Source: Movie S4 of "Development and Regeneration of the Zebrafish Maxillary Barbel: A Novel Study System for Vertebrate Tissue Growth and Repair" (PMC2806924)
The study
The authors describe the anatomy and growth of the maxillary barbel, a thin, transparent, whisker-like sense organ at the corner of the upper jaw, and test what happens after it is cut. They use light microscopy, histology, antibody staining and transgenic fish.

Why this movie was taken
It is part of the live imaging of vessels in the normal, uncut adult barbel. An anaesthetised Tg(fli1a:EGFP) fish lay on a slide with its barbel extended over the glass. The fli1a:EGFP transgene labels endothelial cells, which line blood and lymph vessels; the paper calls the signal green, but these frames look blue-cyan. This is a single view of the barbel tip under UV illumination. A companion clip shows the tip in transmitted light. Dark pigment cells (melanophores) typically lie in a row under the dorsal skin. Clips lasted 10 to 30 s; the exact frame interval and scale are not given, and no clock or scale bar is visible.

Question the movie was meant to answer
Where are the endothelium-lined vessels in the barbel tip, and how are they arranged?

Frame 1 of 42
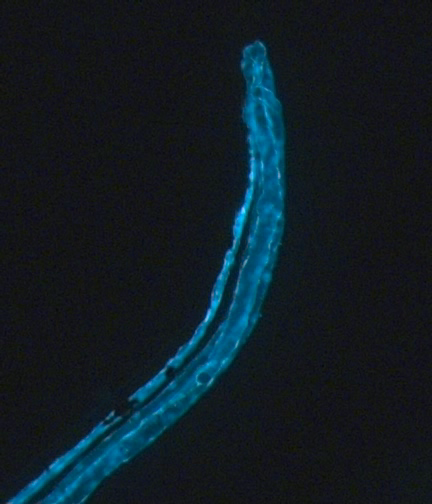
The maxillary barbel is a slender sensory whisker: in adult zebrafish, a skin bearing taste buds and touch-sensitive cells wraps a core of connective tissue, nerves and vessels. Blood must reach the far end and return, so arterial and venous paths have to connect near the tip; lymphatic channels may drain fluid alongside them. The fli1a reporter marks blood and lymphatic endothelium alike (in the adult zebrafish heart, PMC6881116), so it cannot by itself separate artery, vein and lymphatic.

This barbel is uncut, and almost all of its bright signal is endothelium: the skin is only a faint outline around it, and a nearly dark cap of skin extends beyond the blunt end of the vessels. The vessels form two lengthwise systems. A broad column has thin bright lines along its margins and a beaded line within it, probably vessel walls seen edge-on; toward the tip, oblique strands cross and enclose small dark gaps, suggesting a distal loop or network. A narrow, evenly bright strip runs on the other side of a dark band. In the companion transmitted-light clip, blood moves in the column but not along the strip, and the paper's legend for the shaft calls the matching dorsal vessel a putative lymphatic.

The dark band fades before the tip and is probably unlabelled connective tissue. Opaque patches that interrupt the strip nearer the base match melanophores in the companion clip, which makes that side dorsal.

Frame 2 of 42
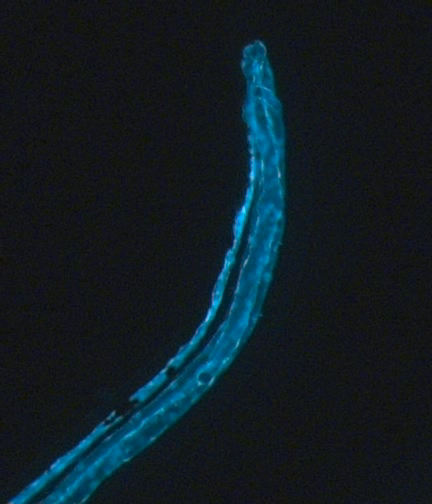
The vessel walls hold still, as expected of established endothelium over so short an interval. The lines along the column, the oblique strands and the dorsal strip keep their course, and the soft mottle in the basal column keeps its pattern, so that mottle is probably fixed structure, such as uneven endothelium above and below the focal plane.

The small dark spot just below the tip is as distinct as before, enclosed by the oblique strands. It is more likely a fixed, unlabelled gap in the distal network than a blood cell. No shadow crosses the column, so the shading gives no evidence of flow. One or two faint bright points inside the column were not there before; they could be fluorescent cells carried in the blood, but points this weak could also be noise.

The round, bright-rimmed dark spot in the column stays put, so it is not a circulating cell; it may be a vessel seen end-on or another fixed structure. The dark band and the melanophores are also unchanged.

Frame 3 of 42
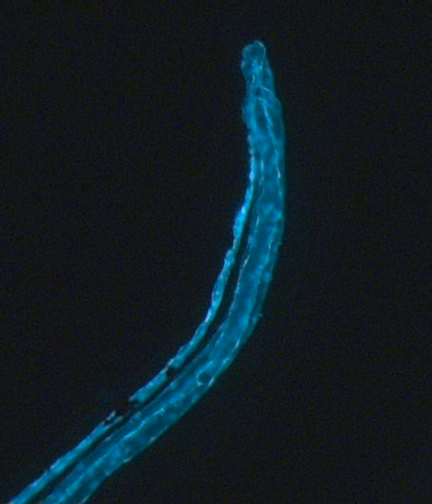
The endothelial network holds its arrangement, as expected for established adult vessels over so short a time. The sharp lines flanking the column keep their course and converge toward the tip, and no new branch appears.

The dark gaps among the oblique strands, including the small spot just below the tip, keep their place and contrast. They look like spaces enclosed by vessels, the sort of avascular island that lies inside a capillary mesh, rather than blood passing through a loop. The points seen in the last frame have gone, and a new one lies farther along the column. An object that occupies one place for a single frame would fit a cell carried quickly by the blood, although one faint point cannot establish this. The dorsal strip and the long dark band show no such change.

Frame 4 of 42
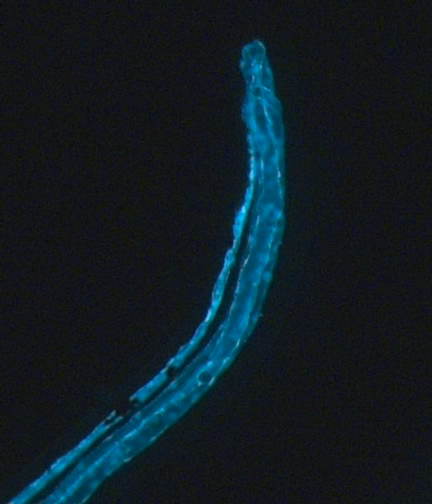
Fluorescent cells are probably travelling through the blood-carrying column while its walls stay fixed. At least two point-like bright specks, clearer than those before, appear inside the column in places that were plain one frame earlier: one beside the beaded line near the base and one partway toward the tip. Each is much smaller than the column is wide, which suits a single cell better than any change in a vessel wall. They could be blood cells carrying the reporter or naturally fluorescent ones; the movie does not say which.

The endothelial lines keep even their short breaks and bright segments, and the soft mottle between them keeps its pattern, so no unlabelled blood is seen as moving shadow. The rounded bright patch at the column's outer margin also stays put. Since the skin is nearly dark, it is more likely endothelium than a skin cell cluster.

The small dark spot below the tip is unchanged among the oblique strands, as expected of a fixed gap in the network.

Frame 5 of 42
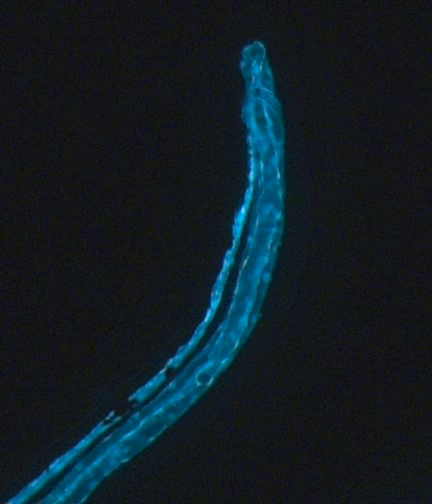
The specks of the last frame have gone and two fainter ones lie elsewhere in the column, which fits cells swept along inside vessels whose walls do not move. None is in the dorsal strip, although its endothelium glows brighter, so simple flicker in proportion to brightness is a poor explanation. The cells apparently move too far between frames to be matched, so direction and speed cannot be read.

The dark and bright blotches in the basal column keep their places; the whole barbel has only shifted by a very small amount along its length. The bright-rimmed round spot and the melanophores close by keep their form. The small dark spot below the tip is as distinct as before, so an intermittently filled vessel is not needed to explain it.

The long dark band remains uniform, giving no sign of what it contains.

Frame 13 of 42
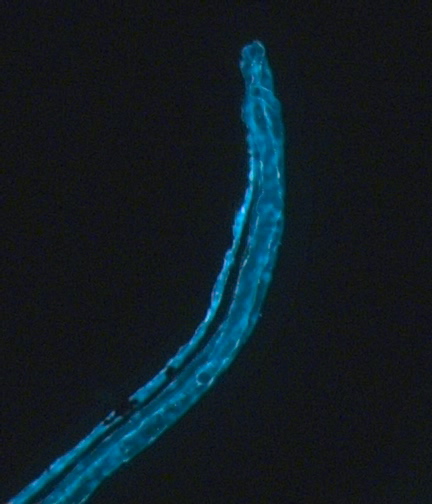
Blood is probably flowing through the column: over this stretch about 16 bright point-like specks appear inside it, each in a single frame and each in a different part of the shaft, including one close to the distal end of the vessels in the latest frame. None appears in the dorsal strip. That split matches the companion transmitted-light clip, where blood moves in the column and not along the strip, and supports reading the strip as the putative lymphatic. The specks are probably fluorescent blood cells; they cannot be followed from frame to frame, so direction and speed stay unknown.

The endothelial framework is fixed. The bright lines keep their course, no vessel branches, opens or closes, and the blotches between the lines in the basal column keep their pattern, so they report fixed tissue rather than shadows of red cells.

The long dark band between column and strip stays uniform and shows no specks. Unlabelled connective tissue, perhaps a supporting matrix rod, is likelier there than a vessel, because a vessel would be outlined by the reporter.

The small dark spot below the tip keeps its place, as a fixed gap would.

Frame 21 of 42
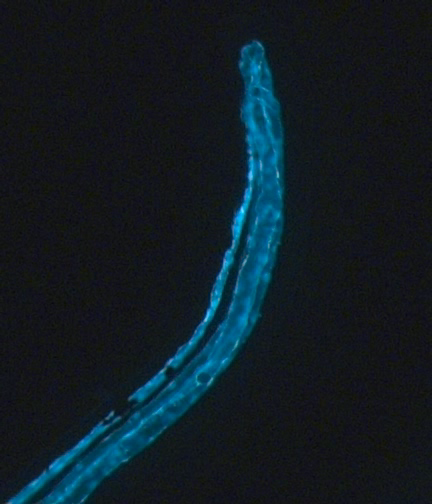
The vessel network is in the same state as before: the endothelial lines flanking the column keep their course and breaks, the oblique strands still cross near the tip, and no wall branches, widens or closes. The melanophores also keep their outlines, so their pigment shows no sign of spreading or gathering.

Specks continue to flash up inside the column, about a dozen over this stretch and two of them in the distal network, which fits blood cells reaching the far end of the vessels. The barbel makes one brief, tiny jolt early on and returns, probably passively; specks at that moment are less certain, but others come while it is still. The basal mottle does not change, so flow shows only as these passing points.

The beaded bright line inside the column lies close to the border between two lanes of moving blood in the companion clip. It is therefore probably where two neighbouring vessels meet, one narrow next to the dark band and one wide on the ventral side. They could be artery and vein, but neither clip gives me a direction of flow.

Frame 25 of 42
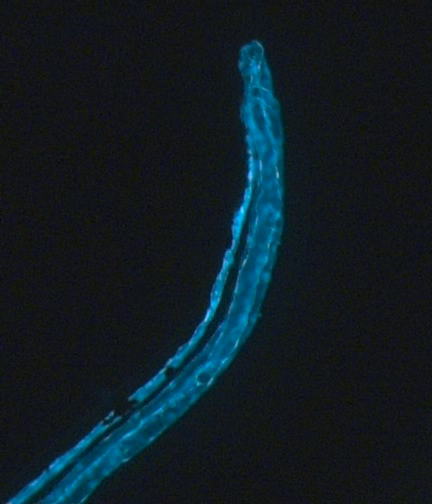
The endothelial framework remains stable: the lines along the column and the oblique strands near the tip keep their course, and the melanophores keep their outlines. No vessel visibly opens, closes or branches.

About nine more specks appear and vanish inside the column over these four frames, so cells probably still pass at an unchanged or slightly higher rate; numbers this small cannot show a real rise.

In the basal column, the mottle lies mainly in the ventral compartment, between the beaded bright line and the outer margin, while the strip of column next to the long dark band stays smoother. The dark and bright patches return in the same places, so this is a fixed difference between the two compartments, probably in how their endothelium is arranged. It is not a sign that only the mottled one carries blood, because in the companion clip blood moves on both sides of the line.

The bright-rimmed round structure sits in the ventral compartment, so blood there probably has to pass around, over or under it.

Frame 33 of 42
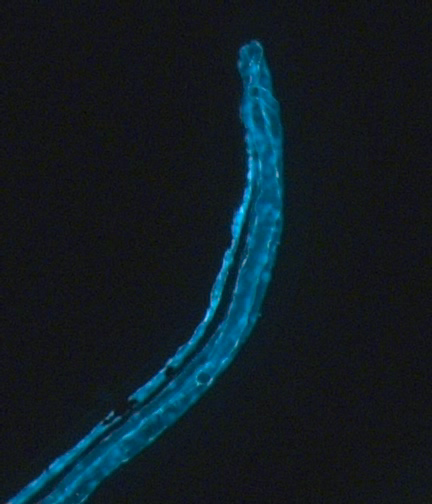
The vessel network has not changed state: the endothelial lines along the column and the oblique strands near the tip keep their course, and the melanophores keep their outlines. This is expected of mature adult vessels, which have no reason to remodel within seconds.

Cells probably continue to pass. About 20 short-lived specks appear in the column over these eight frames, several in the shaft at the start and a particularly bright one near the base at the end, and none clearly in the dorsal strip. A point that is bright in one frame and gone in the next is better explained by a cell in transit than by any fixed structure.

The round structure keeps the same rim, brightest on its ventral side, around the same dark centre. One speck early in this stretch lies within that dark disc for a single frame, so a passing cell may have gone over, under or through it. This makes a vessel turning toward the viewer possible, but no bright line clearly leads into the rim, so an unlabelled body between vessels remains as likely.

The basal mottle is unchanged. Fixed tissue makes this pattern, and it neither shows nor excludes circulation.

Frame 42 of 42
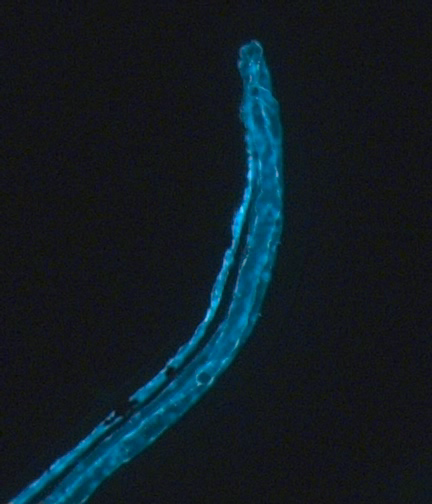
The endothelial network ends the clip in the state it began: the lines along the column keep their course and breaks, the oblique strands still cross near the tip, and no vessel branches or closes. For the question asked, endothelium forms a broad column, probably at least two parallel blood vessels, that ends in a small distal network short of the skin tip, and a separate dorsal strip across the dark band, the putative lymphatic. The network could return blood from the tip, though no complete loop can be traced and the marker does not separate artery, vein and lymphatic.

About 11 more specks pass through the column in these last frames, and one is present in the final frame, so cells are probably still moving in the blood vessels as the clip ends. None can be followed from one frame to the next, so direction is unknown.

The round structure's rim and the mottle in the basal column are unchanged; both are fixed features. The small dark gap below the tip also persists. The vessel tip has eased slightly toward the dorsal side while the base stays in place, probably a passive sway.

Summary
The maxillary barbel is a living sensory whisker whose tissues need blood carried to the tip and back. In Tg(fli1a:EGFP) fish the reporter marks the endothelium lining blood and lymph vessels. In this uncut barbel the skin is nearly dark, and the signal comes mainly from two lengthwise systems: a broad column with bright walls and a beaded line inside it, and a narrow dorsal strip across a dark band. Oblique strands cross near the column's distal end, which stops short of the skin tip. This layout is the same at frames 1 and 42, as expected of mature vessels over a clip said to last 10 to 30 s. No vessel branched, opened or closed, the melanophores kept their outlines, and the soft mottle in the basal column kept its pattern. What does change is that bright points, about two per frame and 77 in all, flash up inside the column and are gone in the next frame. They are probably fluorescent cells carried in the blood. The four counted along the strip all lay near its distal end, where it cannot be cleanly separated from the column. The vessel tip drifted toward the dorsal side by less than a tenth of the column's width, probably a passive sway.

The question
The movie answers it largely. Endothelium-lined vessels run lengthwise in a ventral column and a dorsal strip, separated by an unlabelled band, and the column ends in a small network just below the tip. In the companion transmitted-light clip, blood moves in the column, in two lanes that meet close to the beaded line, and not along the strip. The column is therefore probably at least two parallel blood vessels, perhaps artery and vein, and the strip matches the dorsal vessel that the paper's shaft legend calls a putative lymphatic. A single view cannot show whether crossing strands connect, and no loop, flow direction or vessel identity can be read.

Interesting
1. The passing specks are confined almost entirely to the column, although the dorsal strip is brighter, and the shaft clip shows the same split. I am fairly confident that they are circulating cells, but not which kind: they may carry the reporter or be naturally fluorescent. Faster imaging with a thrombocyte or leukocyte reporter, and gata1:DsRed for red cells, would identify them and give flow direction.

2. The dorsal strip has endothelium but no visible blood. It is probably a lymphatic; I am moderately sure, since a blood vessel with stalled flow is not excluded. A lymphatic reporter and dye uptake from the tissue would test this.

3. A round, dark-centred structure with a bright rim stays in the ventral part of the column throughout. In frame 26 one speck lies within its disc. It could be a vessel turning toward the viewer or an unlabelled body between vessels; I am unsure which. Confocal stacks with an intravascular dye would show whether it has a lumen.

4. The uniform dark band between column and strip fades before the tip. It is probably unlabelled connective tissue, perhaps a supporting matrix rod that leaves the tip more flexible; confidence is low to moderate. Matrix staining on sections and bending tests could check this.

